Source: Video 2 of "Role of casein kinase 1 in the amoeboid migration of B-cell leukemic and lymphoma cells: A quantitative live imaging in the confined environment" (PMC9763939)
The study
The authors inject human B-cell leukemia and lymphoma lines, which are usually non-adherent, beneath an agarose gel that confines them against the dish, film them live, and measure their behaviour with and without inhibitors, chemokines or an adhesion-molecule coating.

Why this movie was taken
It is one of four movies, one per cell line, giving the basic description of each line under confinement. The cells come from a chronic lymphocytic leukemia line, but which one is unsure: the main text assigns Movie 2 to HG-3, the movie legend to MEC-1. No inhibitor or chemokine is mentioned. Single panel, transmitted light (bright-field, 40x objective, widefield microscope), no fluorescent marker; grey contrast shows cell outlines and contents. One frame every 2 s for 80 frames, about 2 min 38 s; clock at top left. Scale bar 20 µm.

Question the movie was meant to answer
What shapes do these cells take under agarose, do they change shape or position over time, and how do they relate to their neighbours?

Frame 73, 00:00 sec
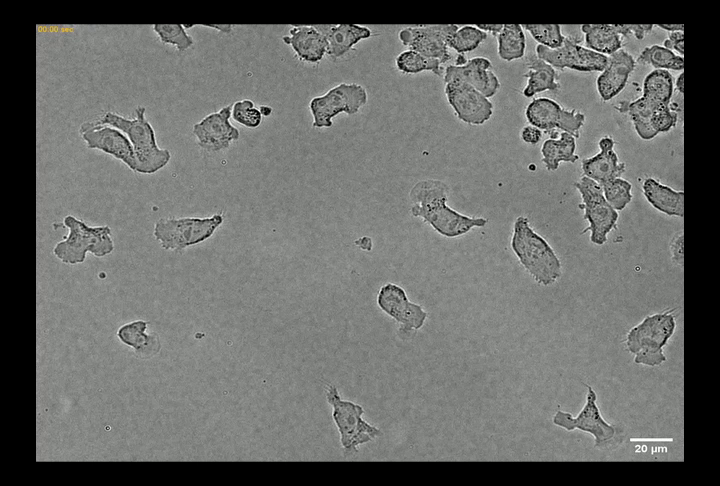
These are human chronic lymphocytic leukemia B cells, squeezed between a dish and a sheet of agarose. The movie's own title card names them MEC-1, in agreement with its legend, although the main text assigns Movie 2 to HG-3. They are usually non-adherent. In other confined leukocytes, actin polymerization pushes the front out while myosin II contracts the cortex and squeezes the rear, so a cell can advance by friction with little specific adhesion. With no inhibitor or chemokine mentioned, the movie asks what this line does by itself: which shapes it adopts, how fast they change, and whether neighbours stick together.

The cells are already flattened and far from spherical, many 20–40 µm long. Several look polarized: one in mid-field has a broad, thin sheet at one end, probably a lamellipodium, and tapers to a narrow tail at the other, resembling a uropod. Others are branched or lobed, and many bear fine spikes that could be filopodia or retraction fibres; a still cannot say which, nor which way a cell is heading. Thick, granular cell bodies beside thin, clear lobes suggest organelles and nucleus are kept out of the protrusions. Some cells are solitary, while others touch in pairs or crowd into a group, through adhesion or simply local density. A few small, round, granular bodies may be dying cells.

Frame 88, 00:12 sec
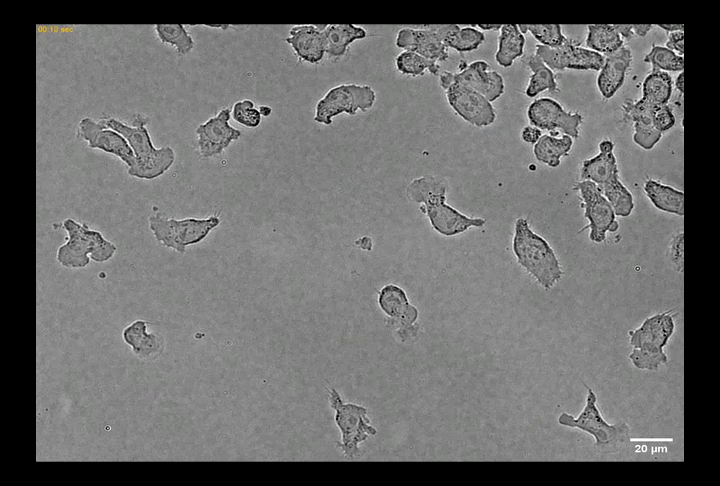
Many of these cells are migrating, and the direction can now be read: the broad, thin end leads and the narrow end follows. The mid-field cell pushes its sheet forward by about 2 µm while its tail barely moves and a waist tightens between sheet and body, which supports the lamellipodium and uropod reading. A solitary cell near the upper middle shifts front and rear together by roughly 3 µm in 12 s, a speed near 15 µm/min, typical of amoeboid rather than slow, strongly adhesive crawling.

Protrusions take two forms, ragged thin veils and smooth, rounded, granule-free lobes. In the crowded group, one such lobe advances about 4 µm, and a small bulge appears on a neighbouring cell's flank within seconds. Pressure-driven blebbing probably contributes, but without an actin marker, actin-driven growth remains possible. Touching cells extend and retract independently while staying in contact, so their junctions do not stop shape change.

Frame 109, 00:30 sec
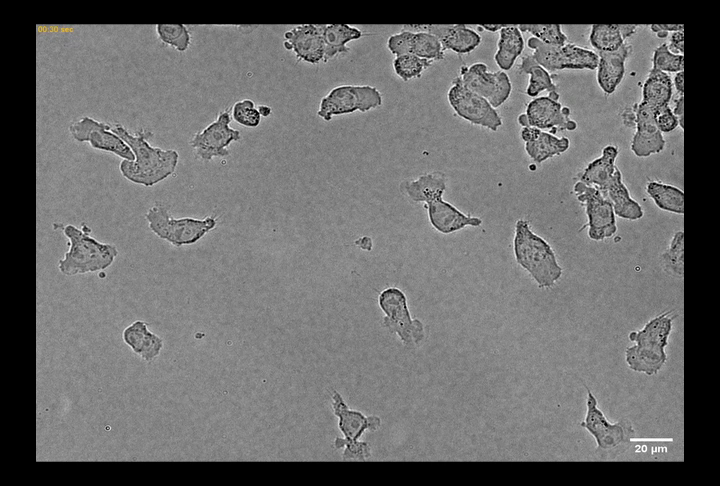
Individual cells are rebuilding their protrusions within seconds, and some are resolving competing fronts into one. The branched cell near the lower right withdraws its side arm by about 10 µm while keeping a thin sheet opposite its tail, leaving a single front-rear axis; cortical contraction outside the winning front would probably do this. A two-lobed cell at the far left instead fills its cleft to form one broad front.

Beside the crowded group, a cell's wide protrusion shrinks while small, smooth, round knobs appear at its tips and then on its opposite side. They look like blebs, perhaps from cortex tearing or detaching under rising pressure, which strengthens the earlier bleb interpretation without showing the cortex itself.

In the left-hand pair, the two broad ends advance in opposite directions by roughly 3–4 µm, so contact does not impose a shared direction. Motility varies: the large spindle-shaped cell hardly moves.

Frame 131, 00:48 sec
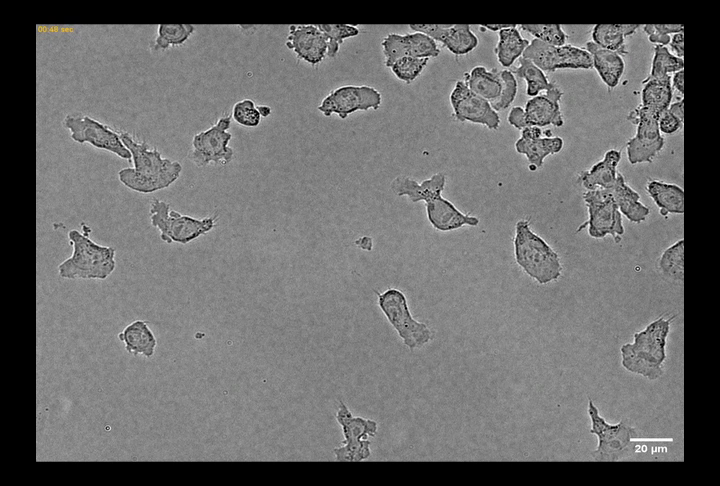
Protrusion and rear retraction are now out of step in many of these cells, so they stretch, split or stall instead of gliding at a fixed shape. The mid-field cell's single sheet divides into two lobes while its tail creeps only about 1 µm; front actin and tension probably become locally uneven. The two-ended cell below it advances its thin front by about 5 µm, but its rear hardly moves, so it lengthens. The branched cell at lower right does the reverse, pulling in its narrow tail by roughly 5 µm.

In the crowded group, a granular cell inflates a smooth lobe on one side as the knobs on its opposite side shrink. Shared cytoplasmic pressure relieved at one weak point would explain this, though separate healing and blebbing events could too.

The solitary upper cell has nearly stopped, and a small knob now bulges from its flank, at an angle to its front. A small cell at lower left has rounded up, so motility is intermittent. The left-hand pair keeps pulling apart by 3–4 µm at each end without separating.

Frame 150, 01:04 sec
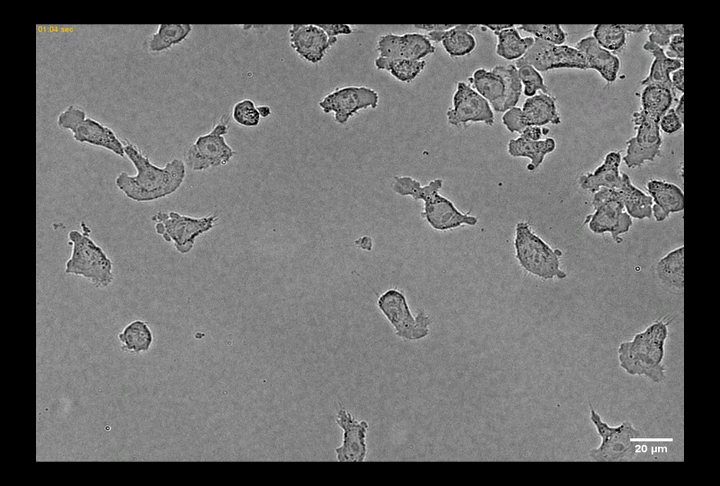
Several cells are abandoning or redirecting a front rather than following it, so polarity here persists for less than a minute in some of them. The clearest case is the cell just below the left-hand pair: its old sheet breaks up into a row of small round knobs, probably blebs, while a bud that appears on its flank at about 00:50 widens into a new front, roughly at a right angle to the old one. The two-ended cell pulls its front back by 3–4 µm and sends a ragged veil sideways, a branched cell at the bottom edge absorbs its side arms into one column, and the stalled upper cell extends its flank knob into a lobe about 5 µm long. Patchy actin growth competing with cortical contraction would probably produce these changes.

The large spindle-shaped cell, quiet until now, grows two small, smooth knobs at and beside its blunt end, but its body stays put. Local cortical weakening could deform a cell in this way without moving it. A cell in the right-hand cluster inflates a clear lobe outward, and expanding margins bring two previously separated neighbours there into contact.

The left-hand pair shows the most persistent polarity. Its broad fronts advance roughly 3–4 µm apart, one now smooth and rounded, while the lower cell's rear is drawn into a thinner neck still touching its partner, suggesting adhesion or slow rear release.

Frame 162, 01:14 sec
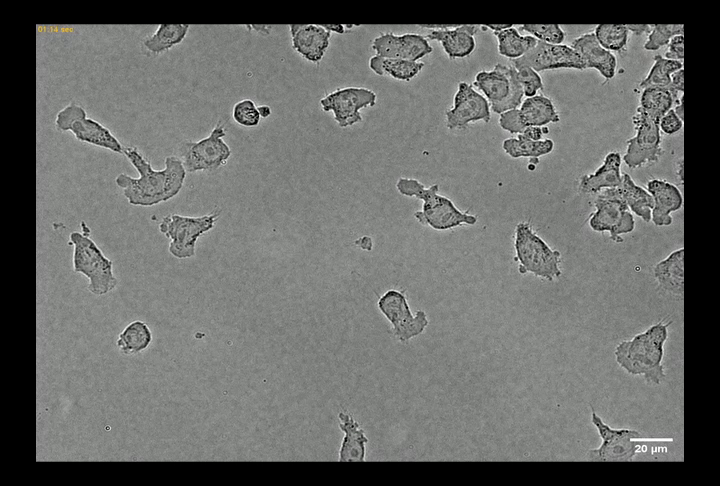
Some cells with competing protrusions are settling on one by reabsorbing the loser, while others are building a second front. The mid-field cell withdraws the shorter of its two front lobes and keeps the longer, as its tail hardly moves, but a small ragged veil now emerges from the flank of its body. At far left, a cell loses its side corner, slims and extends its broad end by about 4 µm. The solitary upper cell spreads its flank lobe into a ragged sheet almost at a right angle to its old, stalled front. Cortical tension probably collapses weaker protrusions while actin growth or pressure sustains others.

The spindle-shaped cell relocates its knobs: those at its blunt end shrink as a new round one grows on the opposite flank, while the body stays in place. The blunt-end knobs swelled within a few seconds and are shrinking within about 15–20 s. Blebs described elsewhere grow for 10–30 s and retract over 1–2 min (PMC4632591), so if these are blebs they are small and quickly sealed.

In the crowded group, a cell pulls in the stalk it had extended to a dark bead. The bead lay at that spot before the stalk reached it, so it is probably debris on the dish rather than shed cytoplasm. The left-hand pair is now linked only by a thin strand, its fronts advancing more slowly, by about 1–2 µm.

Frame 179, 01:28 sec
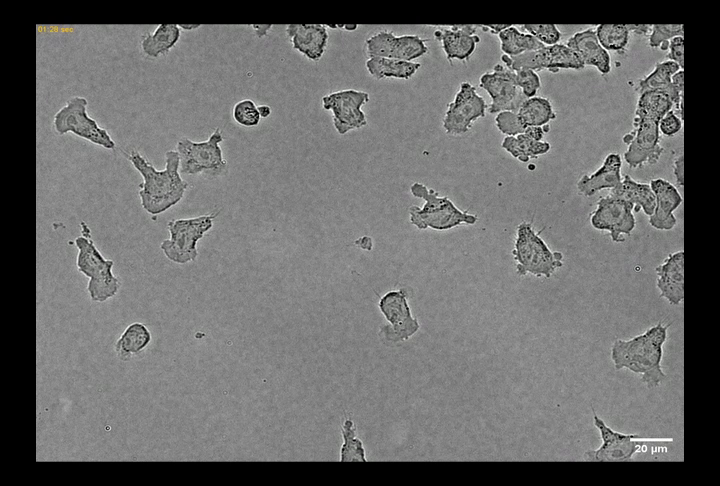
The left-hand pair finally comes apart: the upper cell's tail and its partner's neck draw about 10 µm apart, with only faint strands across the gap, probably retraction fibres or membrane tethers. Opposed front traction and rear contraction probably overcame a weak adhesion. The lower cell also drops one side lobe by about 10 µm and advances elsewhere, while a side arm lies beside its other neighbour.

Holding one lobe for a while does not secure it as the front. The mid-field cell now shortens and narrows the lobe it had kept, by roughly 7 µm, while the ragged veil on its flank widens in line with its unmoved tail. The solitary upper cell advances its flank sheet by about 3 µm as its old front shrinks back by nearly 4 µm. The two-ended cell withdraws its sideways veil and spreads a thin sheet from the opposite corner of the same front, and a small tuft appears at its rear.

Smooth, round bulges, probably blebs, enlarge quickly on a flank in the right-hand column and on the stationary spindle-shaped cell, again without moving the body. The far-left cell pushes its clear front ahead by about 3 µm as a waist forms behind it.

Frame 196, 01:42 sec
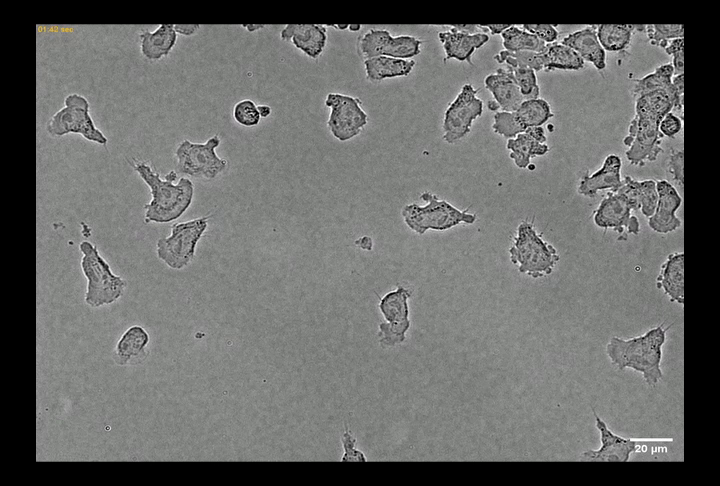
Many of these cells are now resolving into one front again, and several turn that polarity into net movement. The solitary upper cell completes a turn of nearly 90°: its old front is reabsorbed and the former flank sheet, rounder and about 3 µm further on, becomes the leading edge. The lower member of the separated left-hand pair withdraws the side arm beside its neighbour by about 9 µm, leaving a small knob, and spreads a smooth crescent opposite its neck, probably a lamellipodium. Its former partner draws its tail in by about 3–4 µm but sprouts a second lobe, so release from contact did not fix its heading.

The mid-field cell reabsorbs almost all of the lobe it once kept, and its flank veil grows into a broad front in line with its tail. The far-left cell loses its waist as its front fans out, and its rear pulls clear of small dark bodies, either shed membrane or debris. The cell at the bottom edge draws its rear forward by about 5 µm.

The spindle-shaped cell now blebs around much of its margin without moving. Weakening or overcontraction of its cortex probably extends beyond one spot, so pressure has no single outlet to drive a front.

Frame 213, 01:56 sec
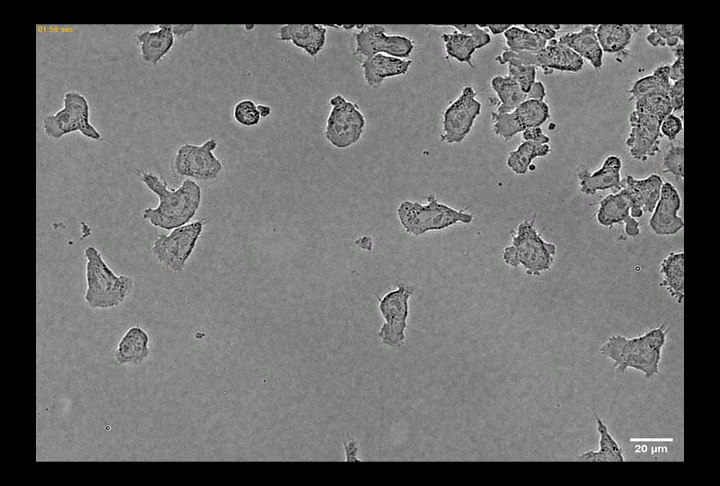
Many of these cells are now coupling front advance to rear retraction, so polarity becomes translocation. The solitary upper cell, stalled earlier, moves its new front about 4 µm while its rear narrows to a knob, and the far-left cell spreads its front as its rear follows by about 3 µm. The mid-field cell gains about 2–3 µm in front, and its tail, almost still for the previous half minute, moves up by about 1.6 µm, so its hold was probably weak or slow to release.

The lower cell of the separated pair absorbs its knob, draws in its neck and pushes its crescent up against the neighbour below it. That neighbour keeps gliding away as they touch, so contact brings no visible arrest. A broad cell at lower right, next to the branched one, shortens a side arm by about 3 µm and extends the front opposite its tail.

The spindle-shaped cell replaces many small blebs with two larger lobes on opposite flanks. Pressure probably concentrates at fewer weak sites as others heal, but opposed outlets still give no net movement.

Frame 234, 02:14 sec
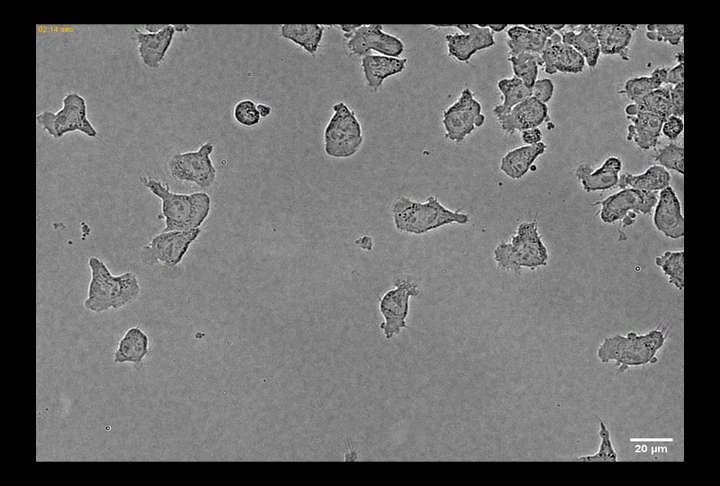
Several cells now glide with front and rear moving together, and one long-stationary cell begins to shift. The solitary upper cell advances about 4 µm and absorbs its rear knob into a taper, near 14 µm/min. The mid-field cell moves both ends forward by about 2 µm, so its tail no longer anchors it.

The formerly spindle-shaped cell keeps one of its two opposed lobes, widening it by about 4 µm as the opposite flank draws in. A single outlet for cortical pressure probably lets body contents follow, although actin-driven spreading could contribute.

The broad cell at lower right finishes absorbing its side arm and becomes one wide lobe with a few small blebs. Other cells do the opposite of persisting. The two-ended cell narrows its lower sheet and retracts it by about 4 µm while its upper end fans out, suggesting polarity reversal, and a cell in the right-hand column, whose smooth front had advanced early on, pulls that front back by 4–5 µm while small blebs fringe its flank.

Contacts remain permissive: in the crowded group, a cell folds its side lobe into a narrow tail and stretches into a teardrop, its front gaining about 3 µm while the tail stays against a granular body that barely moves.

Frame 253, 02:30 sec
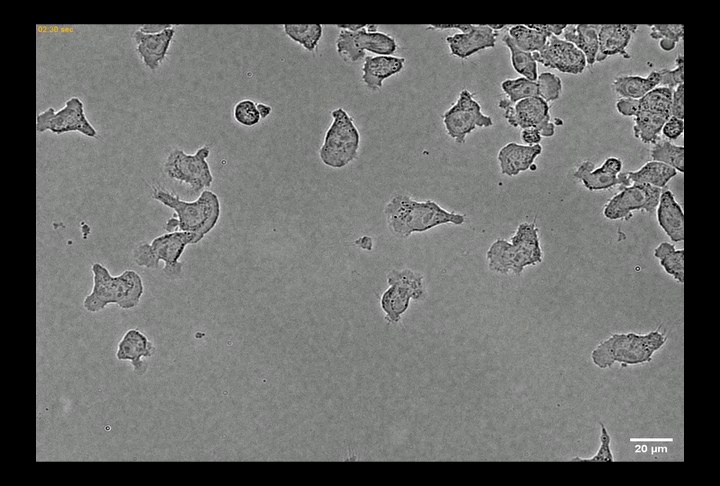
Steady gliding and sudden reshaping now coexist: cells with one front move coherently, while others make new outlets. The solitary upper cell advances its front by about 5 µm and its rear by 3 µm, and the mid-field cell does the same a little more slowly, its knob-like tail following by about 2 µm. The far-left cell, by contrast, lets its broad front pinch into two separate lobes. The two-ended cell retracts its lower end by about 7–8 µm while its upper veil fans out, strengthening the case for polarity reversal.

The lower cell of the separated left-hand pair curves its smooth front past its neighbour and draws in its spiky rear. That neighbour, still in contact, splits its front into two lobes, probably through uneven actin growth or cortical resistance. The small rounded cell at lower left pushes out a stalked lobe, so its rounding was a pause, not death.

In the crowded group, a large granular cell inflates a smooth lobe within seconds, consistent with blebbing. A solitary cell nearby turns a round knob into a tapered arm, suggesting that actin can reinforce a bleb, although none is labelled.

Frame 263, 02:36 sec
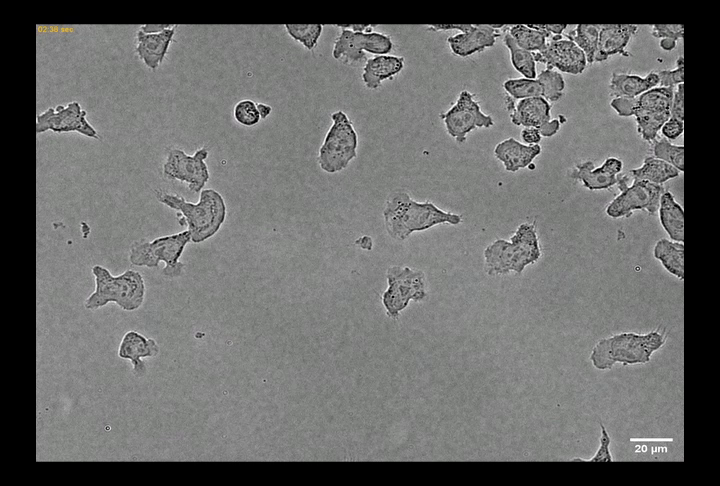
Front-led gliding and pressure-like bulging keep running side by side, and the bulges now show a telling rhythm. Two granular cells, one in the crowded group and one in the right-hand column, enlarge smooth, clear lobes by about 2 µm within roughly 2 s, then barely grow. The column cell's lobe has jumped like this before, at about 02:12 and 02:22, so it grows in steps some 10 s apart. Fast inflation followed by a plateau fits a bleb, probably slowed as local pressure drops and cortex begins to rebuild, with each new step a fresh failure of that cortex.

The two-ended cell draws its old lower end in by another 2–3 µm as granular contents fill its upper sheet, so the body is now following the new front, the best support yet for reversal. The solitary upper cell still glides, its front gaining about 2 µm and its rear 1 µm. The lower cell of the former left-hand pair pushes its crescent on by nearly 3 µm while its two-lobed neighbour extends the opposite way, still touching. The small lower-left cell instead widens a second lobe, so its polarity remains unsettled.

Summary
These confined leukemia B cells probably move by coupling actin-driven spreading or pressure-driven bulging at the front to contraction at the rear; without markers, those mechanisms are inferred. At 00:00 many are already flattened and polarized. Through 00:48 and 01:14, cells split fronts, stall and reabsorb losing protrusions, so front and rear often move out of step. Several change heading through a new lobe on the flank: the cell below the left-hand pair (from 00:50), the solitary upper cell (00:48–01:42) and the mid-field cell (from about 01:08). The left-hand pair, joined only by a thin strand at 01:14, is about 10 µm apart by 01:28, and its lower member then advances against and past its neighbours. From 01:42 several cells regain one front and translocate: the upper cell, after a turn of nearly 90°, glides steadily at about 14 µm/min, and the mid-field cell's tail, which crept and then almost stopped, speeds up. The far-left cell travels about 27 µm before its front splits in two (02:30). The two-ended cell reverses polarity. The spindle-shaped cell stays put while blebbing around its margin (01:04–01:56), then spreads on one side and its centre shifts by about 9 µm. A small rounded body with an attached bead barely changes throughout and may be dying.

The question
The movie answers the descriptive question clearly. Cells take polarized forms with a broad front and tapered tail, as well as branched, lobed, spindle and rounded forms (00:00, 00:48), and single cells pass between these within tens of seconds. Many change position, but intermittently and without a shared direction (compare 01:28 with 02:36). Neighbour relations are answered only partly: cells touch, slide past and separate without arrest, as the left-hand pair shows (00:48, 01:28), while crowded groups persist. Brief filming cannot distinguish adhesion from crowding. The movie's title card says MEC-1, as does the legend, so these behaviours most likely belong to that line and the main text's HG-3 is probably a slip in numbering.

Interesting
First, the far-left cell leaves small dark bodies where its rear had been; they appear from 00:12 and stay fixed to the end. They could be membrane torn off at adhesive sites, like the migrasomes that form on retraction fibres, also in amoeboid Dictyostelium (PMC12887596). But loose particles lie on the dish before cells reach them, the far-left cell overruns one at about 00:45, and the cell below the left-hand pair drags one about 4 µm and drops it. Collected debris is therefore as likely. A membrane dye with integrin or tetraspanin labels would tell them apart.

Second, the spindle-shaped cell blebs on many sides before spreading on one side and moving (01:28–02:36). In confined zebrafish progenitor cells, blebbing from raised cortical contractility precedes a stochastic switch to a single stable front (PMC4328143). The sequence here is clear, but it is one cell and its spreading lobe may be actin-driven. Live actin, membrane and myosin II markers, with graded myosin inhibition, could test it.

Third, the two-ended cell turns its former rear into its front without a visible cue. A small tuft appears at the rear by 01:28, while the old front is still extended, and fans out only as that front collapses after 01:56. Polarity may switch when an old front fails and a waiting rival takes over. I am fairly confident of reversal, not of its cause. Longer tracking of isolated cells with actin and centrosome markers would show how often reversal occurs and what changes first.

